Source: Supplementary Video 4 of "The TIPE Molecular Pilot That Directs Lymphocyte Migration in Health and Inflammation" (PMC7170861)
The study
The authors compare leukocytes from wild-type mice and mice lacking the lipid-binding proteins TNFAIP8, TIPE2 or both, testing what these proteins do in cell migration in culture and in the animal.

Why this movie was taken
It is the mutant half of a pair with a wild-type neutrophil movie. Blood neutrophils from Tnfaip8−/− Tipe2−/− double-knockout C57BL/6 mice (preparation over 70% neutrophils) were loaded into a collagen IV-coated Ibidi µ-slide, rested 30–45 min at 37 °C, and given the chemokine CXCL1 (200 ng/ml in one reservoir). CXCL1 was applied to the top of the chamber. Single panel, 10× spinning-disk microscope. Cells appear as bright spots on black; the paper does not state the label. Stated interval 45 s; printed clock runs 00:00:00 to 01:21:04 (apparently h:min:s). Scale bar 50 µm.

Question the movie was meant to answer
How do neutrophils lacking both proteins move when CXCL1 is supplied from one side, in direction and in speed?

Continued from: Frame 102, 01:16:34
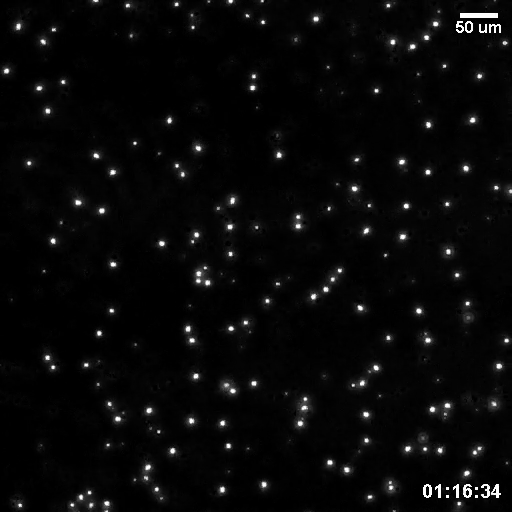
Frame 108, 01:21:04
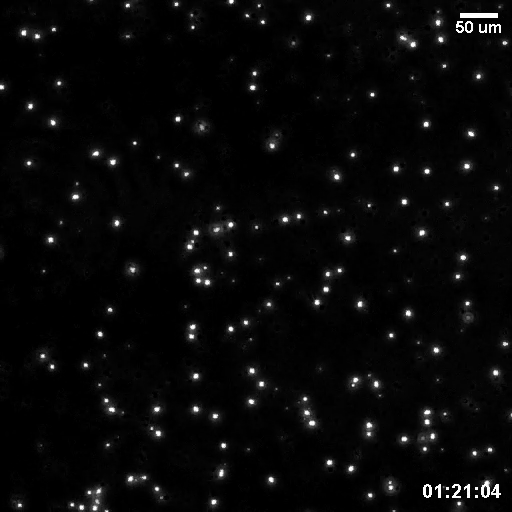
The double-knockout neutrophils end the recording as they began, moving well but poorly aligned with CXCL1. In the centre, one retreats about 43 µm from the source (9–10 µm/min), and another crawls about 36 µm sideways to join a pair. Right of centre, two neighbours run about 25 µm in opposite sideways directions, while one nearer the source advances obliquely about 28 µm.

Local regrouping continues. A lower-central pair splits around a slower neighbour, one member going about 39 µm obliquely toward the source and the other about 28 µm obliquely away. At lower right, cells converge around the second ring, one coming about 34 µm mainly away from CXCL1 and another about 20 µm toward it. At the bottom left, the side away from the source, seven cells now crowd where four stood at the start, some of them immobile throughout. A local attractant or chance remains possible.

After 81 minutes no accumulation on the chemokine side is visible. In the study's wild-type movie, with CXCL1 applied to the same side, over three quarters of moving cells head toward the source in every comparable interval; here the split stays near half. Retained propulsion with failed steering is therefore the simplest reading, probably through poorly confined phosphoinositide or Rac signalling, which this movie does not report.

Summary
Neutrophils normally sense CXCL1 through CXCR2. In other work, Gi, PI3K and Rac signalling builds an actin-rich front, while RhoA and myosin contract the rear; TIPE proteins bind phosphoinositides and TIPE2 restrains Rac (PMC6213092), so they may help align this axis. None of these molecules is visible here.

At 00:00:00 the cells, presumed double knockouts, lie scattered over collagen IV. By 00:06:00 many crawl, and conspicuous runs continue at about 5–10 µm/min until 01:21:04. Individual cells often hold a course for a few minutes, so propulsion and short-term polarity work, but little of a cell's heading is left after 4–5 minutes. Headings differ, even between neighbours: at 00:26:16 and 00:30:01 close pairs split, one cell advancing toward CXCL1 and the other retreating. No interval shows a convincing lean toward the source. Small groups formed and mostly dispersed, and some cells briefly blurred, then crawled on. Nearly a third of the cells never moved, which also excludes drift as the cause of movement. By the end, no accumulation had appeared on the chemokine side.

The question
In direction, these neutrophils ignore CXCL1 as far as the movie can tell. In each interval 43–62% of moving cells end nearer the source, and net progress toward it is about 1% of path length (95% interval −2 to 4%, 129 mobile tracks). In the study's wild-type movie, with CXCL1 also at the top, 76–96% head toward the source and net progress is 37% of path length (30–44%, 54 tracks), from the first minutes on. In speed, mobile mutants average about 4.4 µm/min along their paths, with no slowing over 81 minutes, against about 5.3 in wild type. The mutants' main defect is therefore steering, with at most a modest loss of speed. This rests on one movie per genotype, and a weaker gradient in this particular chamber, or some confused tracks where cells touch, cannot be excluded. The movie does not show which signal fails, nor which of the two proteins matters.

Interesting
1. About 46 of 151 bright cells (30%), including the central pair, keep their positions nearly throughout while neighbours crawl past. In the wild-type movie about 60 of 111 (54%) do so, so immobility is not caused by the deletion. They could be firmly adherent, unresponsive or dying neutrophils, or other leukocytes, since the preparation is only over 70% neutrophils. Ly6G, CXCR2 and viability staining, plus integrin blockade, would distinguish these.

2. Mobile cells repeatedly gather, sometimes around immobile cells or ring-like objects, and a group at the bottom left grows from four cells to seven by 01:21:04. LTB4, which orchestrates neutrophil swarms elsewhere (PMC9576560), could act in single cases. Overall, however, mobile cells lie within 20 µm of others no more often than randomly placed cells would (about 27 against 29 close pairs per frame), so chance explains most encounters. Blocking the LTB4 receptor BLT1 would test the late group.

3. Individual cells blur into rings and resume crawling (00:34:31–00:42:47), usually refocusing by the next frame, 45 s later. Mobile cells do this more than ten times as often as immobile ones, and at the same rate in wild type. General focus loss is therefore unlikely, and the blur probably belongs to crawling itself, perhaps brief partial detachment from collagen or a change of shape, rather than to loss of TIPE proteins. Z-stacks with TIRF or interference reflection imaging would show whether contact is lost.

